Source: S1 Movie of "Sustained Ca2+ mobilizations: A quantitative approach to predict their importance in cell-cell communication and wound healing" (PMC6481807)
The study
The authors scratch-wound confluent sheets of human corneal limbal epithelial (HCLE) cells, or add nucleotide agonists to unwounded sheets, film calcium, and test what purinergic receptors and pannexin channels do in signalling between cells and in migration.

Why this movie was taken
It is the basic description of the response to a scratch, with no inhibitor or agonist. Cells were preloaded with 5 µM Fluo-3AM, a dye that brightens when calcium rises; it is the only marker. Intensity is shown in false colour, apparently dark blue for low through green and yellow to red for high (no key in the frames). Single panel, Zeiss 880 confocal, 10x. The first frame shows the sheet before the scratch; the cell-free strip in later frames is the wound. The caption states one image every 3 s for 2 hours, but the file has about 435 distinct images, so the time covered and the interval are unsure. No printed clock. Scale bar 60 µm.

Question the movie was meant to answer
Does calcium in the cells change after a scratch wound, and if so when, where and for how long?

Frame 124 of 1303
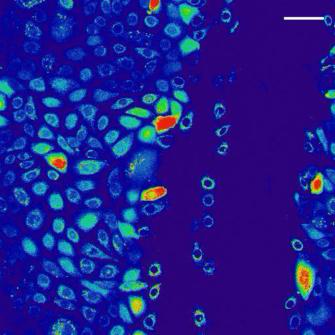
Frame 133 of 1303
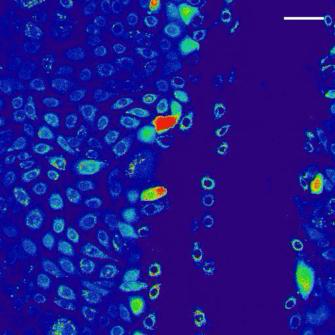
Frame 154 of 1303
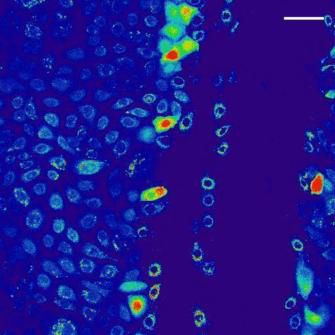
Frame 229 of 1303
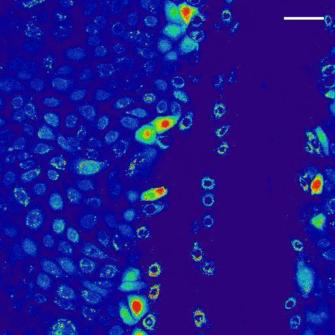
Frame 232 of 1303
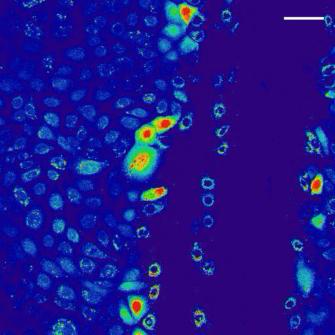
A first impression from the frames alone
After the wave many intact cells appear to undershoot: nuclear centres look dimmer than before the scratch while a perinuclear ring stands out, then the ovals slowly refill. Seen: before the scratch most cells are evenly filled ovals (frame 100). At frames 124-154 many of the same intact cells are dim-centred rings, and by about 224-261 many are filled again, so the state lasts minutes, longer than the roughly one-minute transient. The notes treated rings as trapped dye reappearing, but not as a departure from the starting state. Inference: activated SERCA and plasma-membrane pumps may push nuclear and cytosolic calcium below rest while mitochondria or ER hold part of the load. Known: organelles take up calcium after large transients, and AM dyes can enter organelles. A small focus change or redistribution of dye could look the same.

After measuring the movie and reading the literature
Cells dim below rest after wound calcium wave
In one scratched sheet of corneal cells, 74 of 87 measured cells behind the wound became dimmer in the middle than before the scratch once the calcium wave had passed, and the typical cell took about an hour to return to its starting brightness.

The tests that would decide the cause cannot be run on these movies: there is no calcium-insensitive dye, no z-stack, no pump blocker and no second scratch movie with a starting image. What follows is a measured dimming in one field, with its cause left open.

When a sheet of corneal epithelial cells is scratched, calcium floods the survivors and is mostly cleared within about two minutes. The first reader thought many cells then fall below their starting level, leaving dim nuclei inside rings, and refill by frames 224-261.

The dimming is real. I inverted the colour scale, corrected the shift at the scratch and followed 87 intact cells behind the margin. At frames 151-172, 74 of 87 were clearly below their own baseline, against none in either half of the pre-scratch record. The strip nearest the wound stays above baseline.

Two parts need correcting. Recovery is slower: on the paper's time axis the median trough is near 6 minutes, half recovery near 28 and full recovery near 63, and 20 of 87 cells are still low at the end. And the ring does not gain signal: ring pixels rise in only 12 of 87 cells. About a fifth of cells were already ringed, and a stricter measure finds few true rings. The ring is what remains when the centre darkens, probably dye trapped in organelles.

Focus was the obvious objection. At frame 103 the scratch and shift had happened but 39 cells had not been reached by the wave. They were unchanged; later, 28 of 39 were low. This excludes an immediate jump. It does not exclude later drift, and the granule pattern does go on changing through the movie.

The evidence is mixed on generality. UTP gave a large transient without a prompt dip (0 of 186 cells at 1.4 minutes), BzATP a long elevation, and both a later fall without recovery. The dip does not follow transient duration. The authors' kymograph of cells behind the edge shows dark rows after the wave, and scratched sheets with a P2X7 blocker dip to about 0.8, but their control trace does not dip. The text read comments on neither.

Lower free calcium is the best reading, at about even odds; temporary loss or dilution of cytosolic dye would look alike. Pumps are untested. The nearest paper is the source itself; related wound papers opened by passages reported no dip. Undershoot after a calcium rise is a familiar kind of event. What is new is its measured depth, breadth and length here.

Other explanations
1. Cytosolic dye lost or diluted and later replaced (efflux through P2X7/pannexin pathways, or swelling), trapped dye spared (about 30%). For: fits a spared ring and slow recovery equally well; in both agonist movies the core later falls more than the ring (UTP 0.86 v 0.93, BzATP 0.80 v 0.91), without recovery. Against: recovery needs residual dye or volume recovery; BzATP, a P2X7 agonist, gives no prompt dip. Not excluded.

2. Focus drift or sheet deformation after frame 103 (about 15%). For: a real 1.35 px shift at the scratch; granule correlation does fall and goes on falling (0.935, 0.916, 0.873, 0.83, 0.776); 10x optics make granules a weak focus gauge; the frame-103 test is one frame and excludes only an immediate change. Against: the dip appears as the wave ends and reverses while the granule pattern goes on changing.

3. Loss of out-of-focus light, display or compression (about 5%). For: gaps between cells also fall 1-1.5 units. Against: core falls 9; wound-strip floor stable (5.0 v 4.4).

4. Calcium held in mitochondria or ER making the ring (the first reader's idea). Not supported by the pixels: ring pixels end lower than before in most cells. A brief rim excess of +1.6 at 124-130 is equally explained by the decaying wave. Organelle uptake as such is not tested.

5. Bleaching alone: does not fit the recovery or the flat pre-scratch record.

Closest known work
Nearest: PMC6481807 (source, opened): same experiment; displays the dip in S1 Fig and, with a P2X7 blocker, in Fig 1D, without naming it in the text read. What is left as new is the per-cell measurement: depth, fraction of cells, time course, spared ring, and the frame-103 test.

PMC4387530 (opened by passages): scratch-wounded urothelial sheets, single-cell traces; distal cells "return to baseline"; no undershoot in the passages found.
PMC6409003 (opened by passages): corneal endothelial wound wave and oscillations; no undershoot passage found.
PMC9117764 (opened by passages): later corneal epithelial calcium paper using F/F0 events over a threshold, which would not register a dip; no undershoot passage found.
PMC11234650 (not opened; search text only): PMCA keeps bulk calcium low during store-operated entry; no wound.
From memory, a lead only: post-transient undershoot from slow PMCA up-modulation in T cells.
Searches 25, 26, 31-34 and 38 gave no title or opening reporting a wound-wave undershoot; they cover openly licensed titles and abstracts only.

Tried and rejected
Immediate stage shift or focus jump as cause (unreached cells at frame 103); later drift is not excluded. Out-of-focus light and floor. Saturation: irrelevant, the dip lies in the low blue range. A palette artefact is unlikely because baseline and dip use the same monotonic map, but exact percentages depend on its linearity. Dip size against transient duration: rho -0.18, p 0.10, not supported. Dip size against nearness to the wound: rho -0.46, p 6e-6, one field, possibly confounded. An earlier rim measure found true inversion in only 11% of cells at 124-130 and 2% by 151-172; a radial profile that takes the brightest rim shell gave 56% and about 40%, so the ring count depends strongly on definition and the maximum favours rings (20-22% already before). S4 was measured: mixed trends, no pre-wound value, membrane dye mixed into the colours, so set aside.

